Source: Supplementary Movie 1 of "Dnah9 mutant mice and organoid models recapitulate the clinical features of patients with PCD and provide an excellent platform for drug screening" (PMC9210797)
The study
The authors study DNAH9, an outer dynein arm heavy chain of motile cilia, in connection with primary ciliary dyskinesia. They examine a patient with DNAH9 variants, Dnah9 knock-down mice made with CRISPR/Cas9, and airway organoids grown from these mice, each with controls.

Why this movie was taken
It is the wild-type control for a matching recording from Dnah9 knock-down mice. Nasal mucous membrane was taken from a 40-day-old wild-type mouse (C57BL/6N is the strain given for the mutant line), placed in DMEM/F12 medium in a glass-bottomed dish and filmed ex vivo by high-speed video microscopy with a 100x oil lens. It is a single greyscale view; no fluorescent marker is mentioned for it. Captured at about 200 frames per second (about 5 ms per frame) and said to be played at 5 frames per second. The file has 959 frames but only about 480 distinct, so many are repeats. No clock is printed. The legend gives a 10 µm scale bar, but none is visible in the first and last frames.

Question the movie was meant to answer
How do the cilia of wild-type nasal mucosa behave over time, in beat frequency and pattern?

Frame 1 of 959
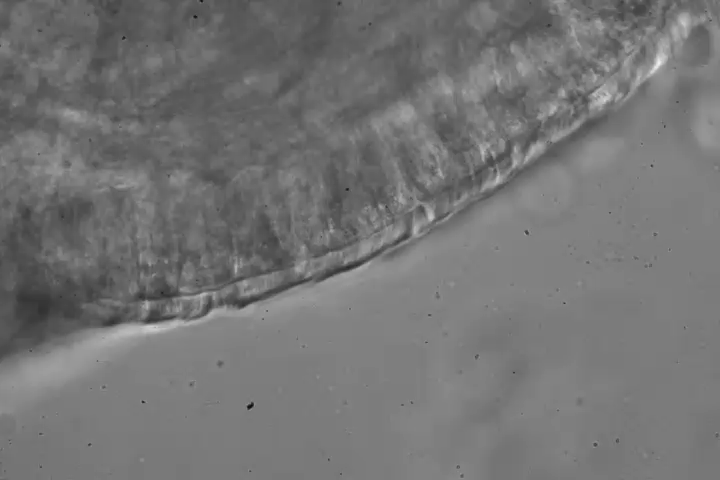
This nasal mucosa carries a respiratory epithelium, seen edge-on at a fold: tall columnar cells stand side by side, faintly striped along their long axis, and their apical surfaces form the thin dark line beneath the fringe. Beyond that line, multiciliated cells extend a dense, nearly continuous carpet of motile cilia into the medium.

Each cilium normally has a 9+2 axoneme. Outer dynein arms use ATP to slide neighbouring doublet microtubules, and structural links turn the sliding into bending; outer arms chiefly set beat frequency and power, inner arms the waveform. From work on human airway cilia, DNAH9 is an outer-arm heavy chain concentrated in the distal axoneme, alongside DNAH5. In the nose, fast forward strokes and bent recovery strokes, phase-shifted between neighbours, propel mucus. This wild-type tissue supplies the reference frequency and pattern against which loss of DNAH9 can be judged.

At this instant the ciliary layer is intact and fairly even in depth, so the cells have kept their cilia through dissection. Its outline steps and some bundles curve where adjacent groups lean differently, which probably reflects cilia caught at different beat phases. One still cannot establish that they are moving, nor their frequency or stroke direction.

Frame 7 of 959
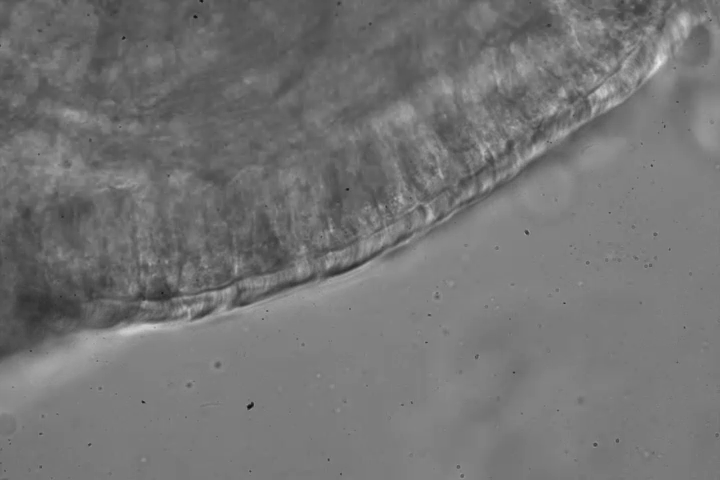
The cilia are beating: within roughly 15 ms, if only about half the file frames are distinct, they change posture while the apical line and columnar cell bodies stay put. This rules out tissue drift and settles the earlier doubt about motility. Beside the darker end of the fold, the curved bundles re-lean and the stepped outline smooths, as the border between differently leaning groups moves along the surface toward the neighbouring cells. Farther along, bright clumped bundles open into finer, parallel shafts.

Probably dynein arms on different doublets are active in turn, bending each axoneme, while neighbours lag slightly, so posture differences travel along the carpet as they would in a metachronal wave. The interval likely covers only part of a beat, since mouse airway cilia typically need some 50–100 ms per cycle. Forward and recovery strokes cannot yet be told apart. A few suspended particles shift slightly, too little to establish flow.

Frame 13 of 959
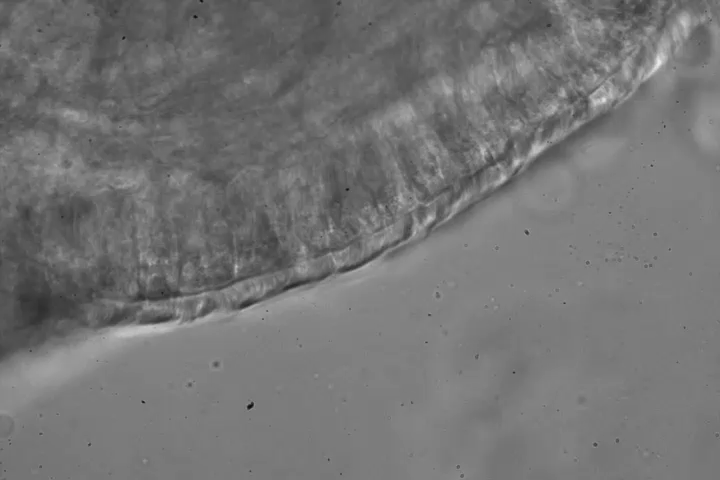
Multiciliated cells keep beating over roughly another 15 ms, if about half the file frames are repeats, and neighbouring groups of cilia pass through different postures together. Near the darker end, cilia that stood as curved, separate bundles re-lean. Along the middle of the epithelium, fine parallel shafts give way to scalloped tip outlines with several dark-edged groups, and farther along the shafts gather into coarser, oblique bundles. The apical line and columnar cells stay fixed, so axonemal bending, not tissue movement, causes this.

The repeated groups suggest local synchrony with phase lags, probably from hydrodynamic coupling between cilia with similarly oriented basal bodies. Travel differs by place. Near the darker end the border between groups stays almost where it was, so the direction I inferred there needs caution. In the middle, another border slips away from the darker end by somewhat less than a ciliary length, as a travelling phase would.

I cannot identify a full return to a starting posture, so frequency and stroke direction remain open. The suspended particles scarcely move, which reveals no flow over so short an interval.

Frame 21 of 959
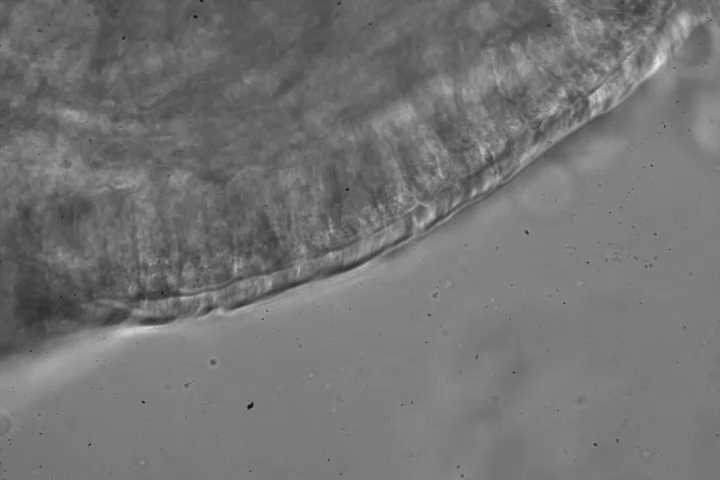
Most cilia along the middle of this epithelium have come into similar postures, while a phase boundary persists near the darker end. Over roughly 20 ms, allowing for repeated frames, the scalloped groups merge into fine, nearly parallel shafts under a smooth tip line, probably because neighbours are passing through the same part of the beat with little lag.

Near the darker end, the curved bundles and their border shift a short way toward the middle of the epithelium, and a second border forms behind them. This partly restores the travelling-phase reading I had weakened, though a metachronal wave needs repeated passages to confirm.

Several suspended particles now drift slightly toward the darker end while other specks stay fixed. This is weak evidence for cilia-driven flow, although bulk movement of the medium could do the same. If both directions hold, the wave would run against the flow (antiplectic). A completed beat, and therefore frequency, is still not identifiable.

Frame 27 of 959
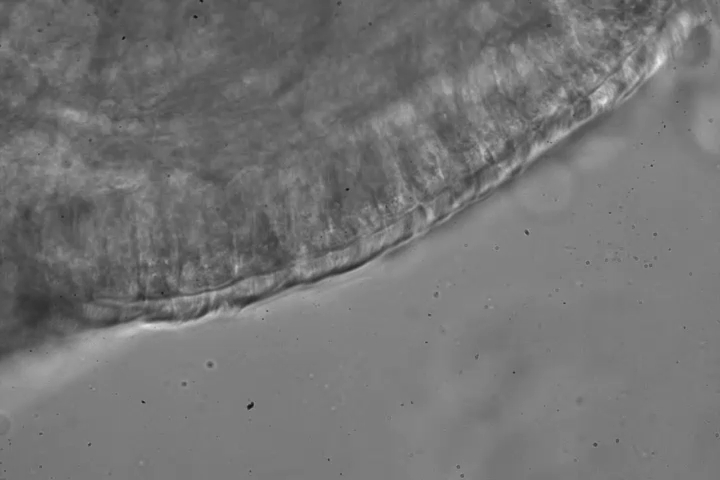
Groups of cilia near the darker end are handing their beat phase on to their neighbours. Over about 15 ms, allowing for repeated frames, the notch in the tip line moves toward the middle of the epithelium, and shafts that stood nearly straight just ahead of it bend into curved bundles with tips pointing toward the darker end. The apical line stays fixed. This progress strengthens the travelling-phase reading, probably because each group begins its bend slightly after the one behind it. In the middle, the smooth tip line becomes gently undulating again, so the near-uniform posture was brief.

A few particles near the darker end drift farther that way while others barely move. This local difference favours cilia-driven flow over bulk medium movement. An antiplectic wave, running against the flow, therefore stays likely here. Other airways do not settle it: that is the usual description, mostly from immersed samples, but waves in six other vertebrate tracheas ran with the transport (PMC8827335). The curved bundles could belong to either stroke, and without a tracked full cycle, frequency remains open.

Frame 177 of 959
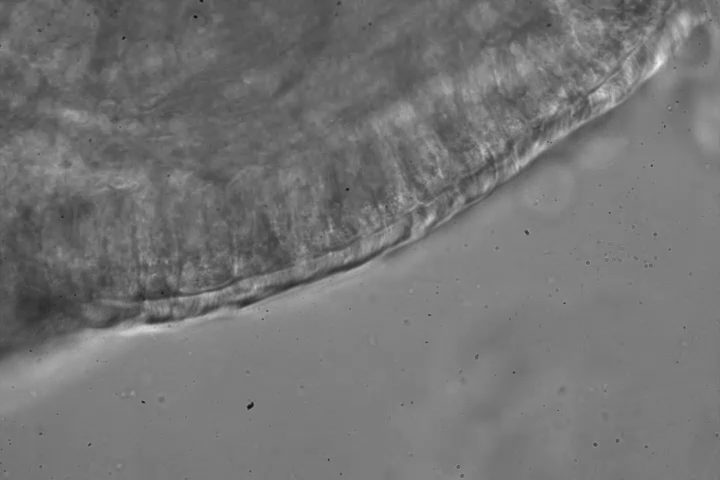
The mucosa keeps beating in the same coordinated way about 0.4 s later, allowing for repeated frames. The columnar cells, apical line and depth of the ciliary carpet are unchanged, so there is no sign of ciliary loss or tissue drift. One short stretch beyond the middle, about one ciliary length wide, barely moves while both its neighbours beat; it may be a non-ciliated cell or cilia beating out of view.

A cycle can now be estimated. Near the darker end the whole posture recurs after about 55–65 ms, or 15–18 Hz, although the notch at the tips can form twice within that time. In the middle, postures recur after about 45 ms, near 22 Hz, so cell groups on one sheet do not share one rate. Both figures rest on the frame-repeat assumption.

Bundled postures again pass toward the middle, and within the middle the beat lags progressively with distance from the darker end. This second passage makes a metachronal wave more convincing there, probably maintained by hydrodynamic coupling between neighbours.

Suspended particles all drift toward the darker end while stuck specks remain. The wave in the middle therefore runs against the drift, which supports the antiplectic reading. The fast and slow strokes are still not separable.

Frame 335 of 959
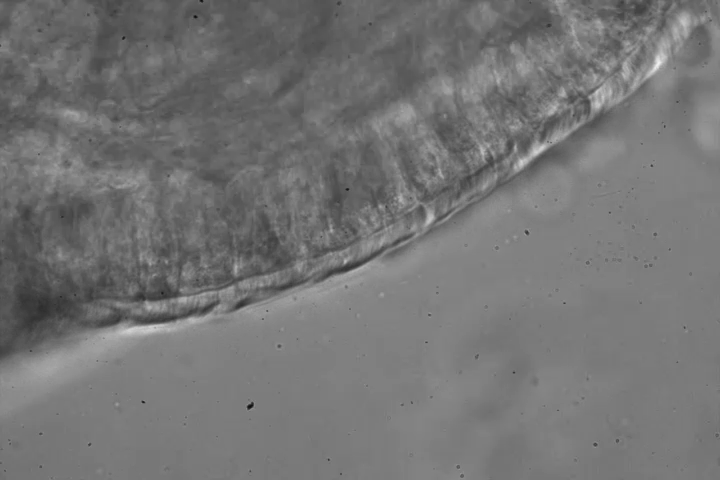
The wild-type mucosa is in the same working state about 0.4 s later, if half the file frames are repeats: the columnar cells, apical line and depth of the ciliary carpet are unchanged, and the cilia still beat in coordinated groups. A curved bundle with a notch at its tips persists for part of the cycle near the darker end, opens into a smoother carpet, and re-forms at nearly the same place after about 65–70 ms. That gives roughly 15 Hz, the slow end of my earlier estimate for this region, while the middle still beats faster.

Suspended particles drift together toward the darker end, the nearer ones by roughly a third of a ciliary length per beat and the distant ones more slowly, while stuck specks stay put. Drift that fades away from the epithelium favours cilia-driven flow over bulk drift.

The notch near the darker end mostly holds its place this time, so cilia there behave as a locally synchronised patch. In the middle, phase still passes from group to group away from the darker end, against the drift, so the antiplectic reading holds there but not for the whole sheet. The rapid opening may belong to one stroke, but I cannot assign it.

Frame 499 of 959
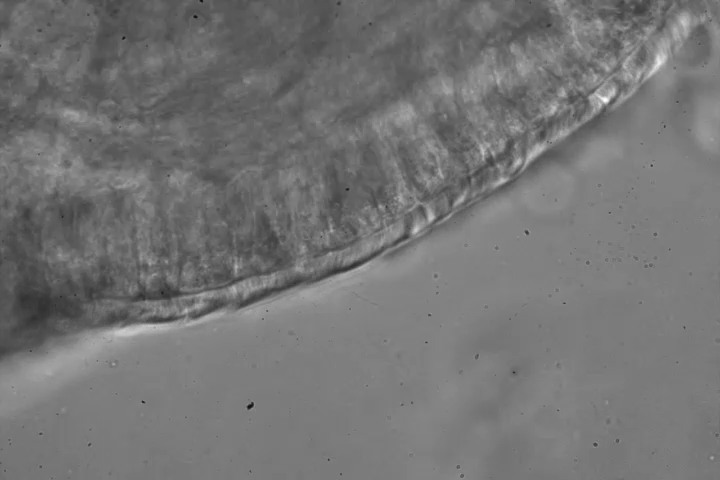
The nasal epithelium sustains its beat and its fluid transport: about 0.4 s later, if half the file frames are repeats, the columnar cells, apical line and carpet depth are unchanged. Near the darker end the cilia return to a similar posture after about 60–65 ms, again roughly 15–16 Hz, while the middle takes only 45–50 ms.

Near the darker end, neighbouring ciliary patches part over about 20–30 ms as their shafts lean differently, and the gap largely closes within about 10 ms. That asymmetry could reflect slow and fast phases of the stroke, but gap width is not the stroke itself, so I cannot assign them. The borders there stay nearly in place, as before, which favours a locally synchronised patch. In the middle, by contrast, the lag keeps running away from the darker end, so a travelling wave and a fixed border exist side by side, perhaps because groups with different natural rates cannot lock together.

Another trackable particle drifts steadily toward the darker end, about half a ciliary length per beat, and nearly all other moving particles go the same way while adherent specks stay still. This strengthens cilia-driven flow in that direction, against the wave in the middle.

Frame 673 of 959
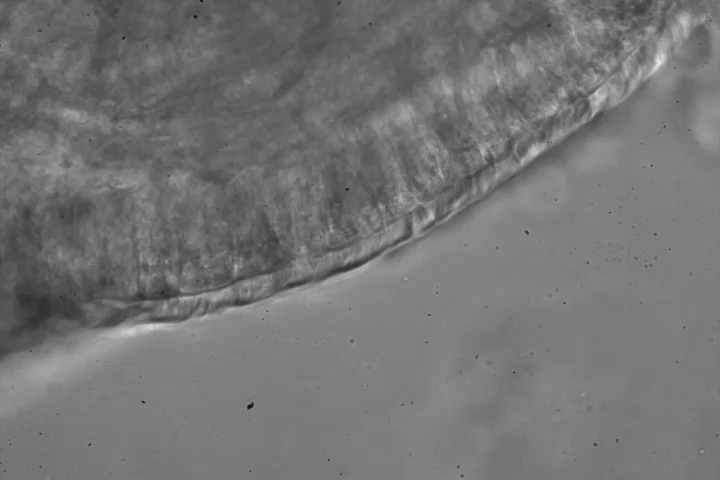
The wild-type epithelium holds its working state for about another 0.4 s, roughly six or seven beats near the darker end if half the file frames are repeats. The columnar cells, apical line and carpet depth are unchanged; only the short quiet stretch beyond the middle still shows no clear beat. Cilia near the darker end again approach a similar posture after about 65 ms, which fits roughly 15 Hz, though the match is not exact, and those in the middle after about 45 ms.

Local synchrony is clearest here. Between two borders that stay almost in place, cilia curve into separate bundles, then straighten together into a block of fine parallel shafts spanning what looks like several cell widths. The step at its edge then largely vanishes within about 10–15 ms, probably as the lagging neighbours catch up. The fixed borders again favour patches with phase lags near the darker end, perhaps because cell groups differ slightly in ciliary orientation, coupling or natural rate; the middle continues to carry phase away from that end.

Suspended particles have been exchanged while adherent specks remain, and those that can be followed still drift toward the darker end, so transport continues in the same direction.

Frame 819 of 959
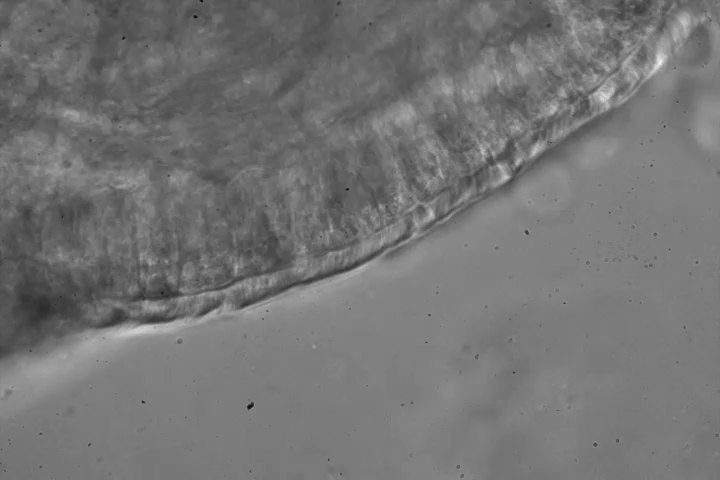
The epithelium is still beating about 0.37 s later, if half the file frames are repeats, with the columnar cells, apical line and carpet depth unchanged. Near the darker end, curved bundles and their notch open into fine parallel shafts within about 15 ms, re-form over about 25 ms, then ease toward opening again. Matching postures recur after about 55–75 ms, so this region still beats near 15 Hz, while the middle recurs after about 45–50 ms, some 20–22 Hz. The notch again forms at nearly the same place, which supports a locally synchronised patch there, beside a middle stretch whose phase still travels away from it.

Two suspended particles drift toward the darker end together, the one nearer the cilia by over half a ciliary length per beat and the farther one more slowly. The nearer one slows as the bundles build, then advances as they reach full curvature and begin to open; the farther one is too faint to time. Such pulsed drift would favour cilia-driven flow over bulk movement. The build-up probably includes the recovery stroke, but one particle over one cycle cannot establish that.

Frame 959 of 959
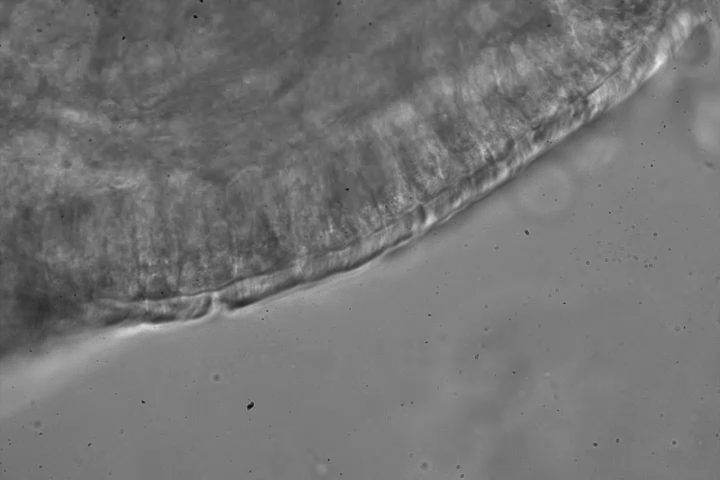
The wild-type epithelium ends the recording still beating, about 0.35 s on and roughly 2.4 s in total if half the file frames are repeats, with columnar cells, apical line and carpet depth unchanged. Near the darker end the cilia regain a similar curved posture and tip notch after about 65 ms, another beat near 15 Hz, although the notch is now deeper. Sustained dynein activity in the axonemes would explain this steady rhythm.

Within that beat, a second border appears nearer the darker end while the first persists. The patch then opens into fine shafts within about 10 ms, and bundles re-form over about 20–25 ms at nearly the original place. A locally synchronised patch still fits best there, while the middle, beating faster, goes on passing its phase away from the darker end.

One suspended particle drifts toward the darker end by about half a ciliary length per beat, and all the others that move go the same way while adherent specks stay put. Its fairly even drift does not reproduce the pulse I described earlier, so that argument weakens. The shared direction, with slower drift farther from the cilia, still makes cilia-driven transport likely, and the wave in the middle runs against it.

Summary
This mouse nasal epithelium is a sheet of multiciliated columnar cells. In motile cilia generally, axonemal dyneins slide doublet microtubules and structural links turn sliding into bending. The file holds about 2.4 s of real time if half its frames are repeats. From the first changes (frames 1–21, about 50 ms), neighbouring groups of cilia pass together through curved, bundled and straighter postures, while the apical line and cell bodies stay put. Beating continues at about 0.4 s (frame 177), 1.7 s (frame 673) and 2.4 s (frame 959). The kymograph shows the same: a flickering ciliary layer of constant depth under a still cell border, with no pause at the sampled site. Two kinds of coordination coexist. Near the darker end, cilia act as a locally synchronised patch whose border moved early on but later mostly held its place. In the middle, phase travels away from the darker end throughout, with a wavelength of roughly three ciliary lengths. Suspended particles drift toward the darker end, up to about half a ciliary length per beat and several times slower far from the cilia, while adherent specks stay, so the carpet very probably transports fluid, and the wave in the middle runs against that flow.

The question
The movie largely answers this. Wild-type cilia beat continuously and in local coordination. The exception is one short stretch beyond the middle, about one ciliary length wide, with no clear beat; it may be non-ciliated or beating out of view. Frequency differs along the sheet: postures recur after about 65 ms near the darker end (about 15 Hz) and about 45 ms in the middle (about 22 Hz), in every part of the recording. Farther along, the rhythm is mixed, with components near 22–24 Hz and faster ones that may be harmonics. This assumes 200 frames per second and paired repeats. Pattern is less certain: cilia alternate between curved bundles and parallel shafts, but forward and recovery strokes and beat amplitude are unresolved. This recording alone cannot show what DNAH9 contributes. In the matching knock-down recording far less of the tissue flickers and particles show almost no drift, though that tissue is ragged and its cilia are not seen in the same clean profile.

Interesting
First, the patch border near the darker end recurs at nearly the same place (frames 335–959) and lies where the rhythm changes, from about 15 Hz through 17–19 Hz toward 22 Hz in the middle. Groups with different natural rates may fail to lock, or the fold may bring differently angled cilia into view. I am confident of the recurrence and the rate difference, not the cause. Map beat frequency and phase from above, then stain basal feet and cell borders in the same tissue.

Second, the wave in the middle runs against the particle drift, as antiplectic models predict for efficient transport (PMC5845650), whereas waves in six other vertebrate tracheas ran with the transport (PMC8827335). Immersion in medium without a mucus layer could matter. Confidence is fairly high for direction along this edge, low for the full direction on the surface; film from above with and without mucus.

Third, groups sometimes build up over about 20–30 ms and open within about 10–15 ms (frames 499, 819, 959), but brightness changes over the whole recording show no consistent slow-rise, fast-fall asymmetry. Kymograph marks also vary between beats, perhaps because the sampled site lies where 15 and 19 Hz rhythms overlap. Confidence is low that either reports single strokes; single-cilium tracing at 500 frames per second or more would decide.

